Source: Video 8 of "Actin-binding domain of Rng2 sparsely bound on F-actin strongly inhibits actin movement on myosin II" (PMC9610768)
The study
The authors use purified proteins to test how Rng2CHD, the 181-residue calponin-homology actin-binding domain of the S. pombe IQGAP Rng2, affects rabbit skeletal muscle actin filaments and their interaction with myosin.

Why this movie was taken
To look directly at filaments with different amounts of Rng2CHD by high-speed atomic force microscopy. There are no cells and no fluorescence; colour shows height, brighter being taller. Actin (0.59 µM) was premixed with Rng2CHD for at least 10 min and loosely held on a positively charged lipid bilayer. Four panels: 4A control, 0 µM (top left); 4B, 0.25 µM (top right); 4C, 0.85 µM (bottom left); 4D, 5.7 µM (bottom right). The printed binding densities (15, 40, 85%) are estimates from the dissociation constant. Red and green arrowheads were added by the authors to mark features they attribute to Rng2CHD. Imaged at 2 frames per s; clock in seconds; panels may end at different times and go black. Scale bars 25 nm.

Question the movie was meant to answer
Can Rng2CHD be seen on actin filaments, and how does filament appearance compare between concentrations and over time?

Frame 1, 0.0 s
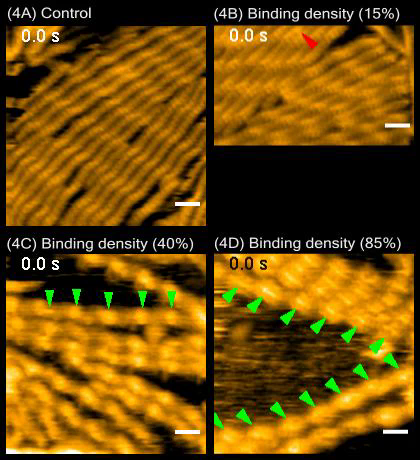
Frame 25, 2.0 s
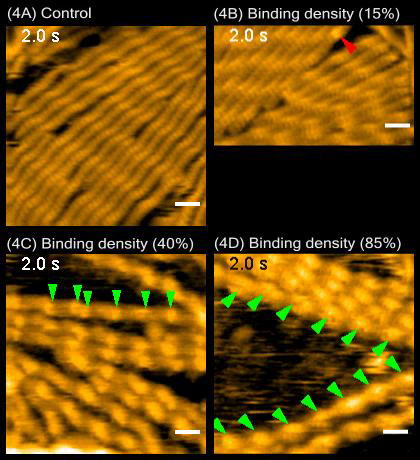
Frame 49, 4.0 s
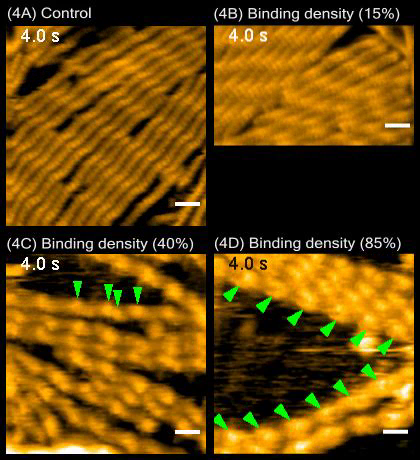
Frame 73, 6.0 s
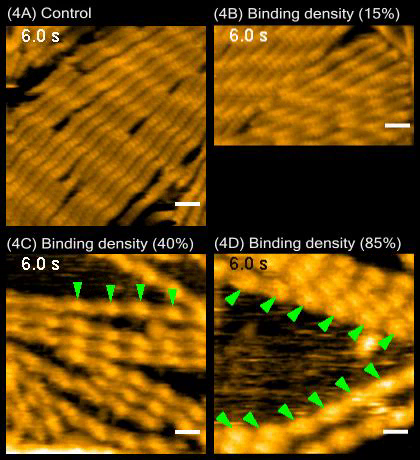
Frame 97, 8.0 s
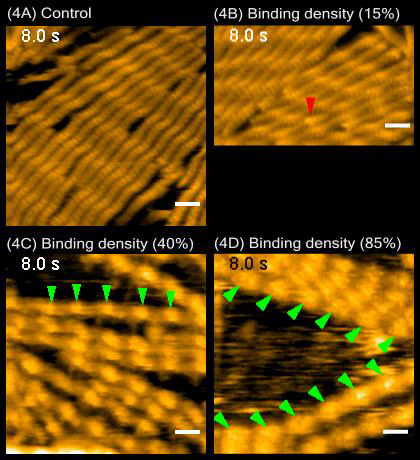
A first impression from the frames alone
Half-helix spacing may shorten by 40% density and then shorten no further. Seen: earlier measurements gave about 34 nm in control and 15%, and about 32-33 nm at 40% and 85%. My reading of end-to-end marks on the 40% edge filament at 0.0 s gives roughly 31 nm per block. The 40% and 85% values are alike although the printed density doubles. Known: cofilin shortens the actin helix when it binds, so a binding protein can change twist. Inference: if real, a change complete before most subunits are occupied would mean that bound domains alter unoccupied neighbours, a cooperative effect that could matter for myosin. The difference is only 1-3 nm from one field per condition, so drift, scale calibration and different scan angles could produce it.

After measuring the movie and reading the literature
Actin helix shortening that levels off: already published
Actin crossovers average about 1.5 nm (roughly 5%) closer together in the two higher-Rng2CHD panels than in the control, but the gap is not significant when similarly oriented filaments are compared in this movie, and the authors already plotted and interpreted the same levelling-off from a larger data set.

The test this claim most needs, comparing filaments that lie in the same direction, did not support it in this movie. Control and 85% filaments in a similar angle band differ by 0.32 px (11 and 9 location clusters, p=0.94), whereas the two orientations inside the 85% panel differ by 1.49 px (9 clusters each, p=0.03). The test is small, and it cannot rule out a shift of about 1 nm. Replicate fields, raw heights and scan angles are not available.

Actin is a two-stranded helix whose crossovers appear as high spots. The first reader thought these spots move closer by 40% Rng2CHD density and then stop, implying that bound domains twist unoccupied neighbours.

Without matching for orientation, the observation is partly there. Mean spacings are 33.4, 32.8, 31.9 and 31.7 px for control, 15%, 40% and 85%, at about 1 nm per px. In the 40% panel 27 of 36 clusters, and in the 85% panel 15 of 18, fall below the control mean; so do 17 of 44 in the control itself. By peak spacing 40% and 85% are alike (p=0.98), but autocorrelation separates them (p=0.016), so the plateau depends on the measure. The method recovers a deliberate 6% shrinkage and is not fooled by blur; drift is small. The subunit ripple confirms scale only in the control and 15% panels. Video 9 could not test repeatability.

The source paper already contains the result. Figure 4E and Table S2 give 36.4, 35.5, 35.0, 34.1, 34.2 and 34.2 nm, with 917 to 2225 measurements each, and the text says supertwisting nearly saturates at 40% and is apparently cooperative. A second AFM method found 37.4 to 36.4 nm. Those values also correct the reader: 1.4 of the 2.3 nm drop is present by 15%. The Discussion draws the cofilin and myosin links.

What is seen is a shorter mean spacing in two fields. Its cause, its spread to unoccupied subunits and its effect on myosin are untested here. Densities come from a dissociation constant, the published counts reuse filaments over about 20 frames (so p values are probably inflated, inference), and the authors keep a memory of transient binding as an alternative. I put a real shortening at about 0.6 and change in unoccupied subunits at about 0.4. The nearest independent paper shows cofilin shortening pitch by 25%, spreading to bare actin. No new biology remains, only a caution about orientation.

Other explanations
1. Orientation, scan direction or scale differing between fields. FOR: the roughly matched comparison loses the gap and D varies with orientation; C and D have no ruler. AGAINST: authors corrected piezo nonlinearity; the matched test is small (11 vs 9 clusters); two of two AFM methods in the paper show shortening. About 0.3 as sole cause overall, about 0.5 for most of the gap in this movie.
2. Peak picking on bright clusters. FOR: SD rises 2.9 to 5.0 px. AGAINST: blur control null. Bead tracking agrees but also uses bright peaks, so it does not exclude this. 0.2.
3. Lateral packing. FOR: D's packed sheet (31.0) is shorter than its edge pair (32.3), the same split as orientation, so the two cannot be separated. AGAINST: control A is packed and long. 0.15 as contributor.
4. Drift. AGAINST: at most about 0.3% (vertical slow axis assumed). <0.05.

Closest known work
PMC9610768 (opened; source): same measurement, plateau, cooperative inference and myosin link; more concentrations and data. Nothing biological is left as new.
PMC4337605 (opened; nearest independent paper): cofilin shortens half-helical pitch by about 25% and this spreads to the bare pointed-end side; same method and idea, different protein, larger change.
PMC7246755 (opened, searched passages): review of long-range actin allostery, including drebrin and CH-domain proteins; Rng2 pitch not seen there.
PMC8315802 (opened, searched passages): Rng2(1-189) bends actin on membranes; same domain, bending not pitch.
PMC5071871 (abstract only): cofilin and myosin exclude each other through filament change.

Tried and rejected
First tracer returned no output. A looser tracer crossed filaments; same order, 33.5, 32.7, 32.1, 32.0. Subunit ruler failed in C and D. 2D power spectrum mixed directions. Video 9 unusable. x/y scale fit poorly constrained. Drift and blur rejected as causes. My earlier draft rated the cooperative reading 'partly supported'; lowered after the orientation test.

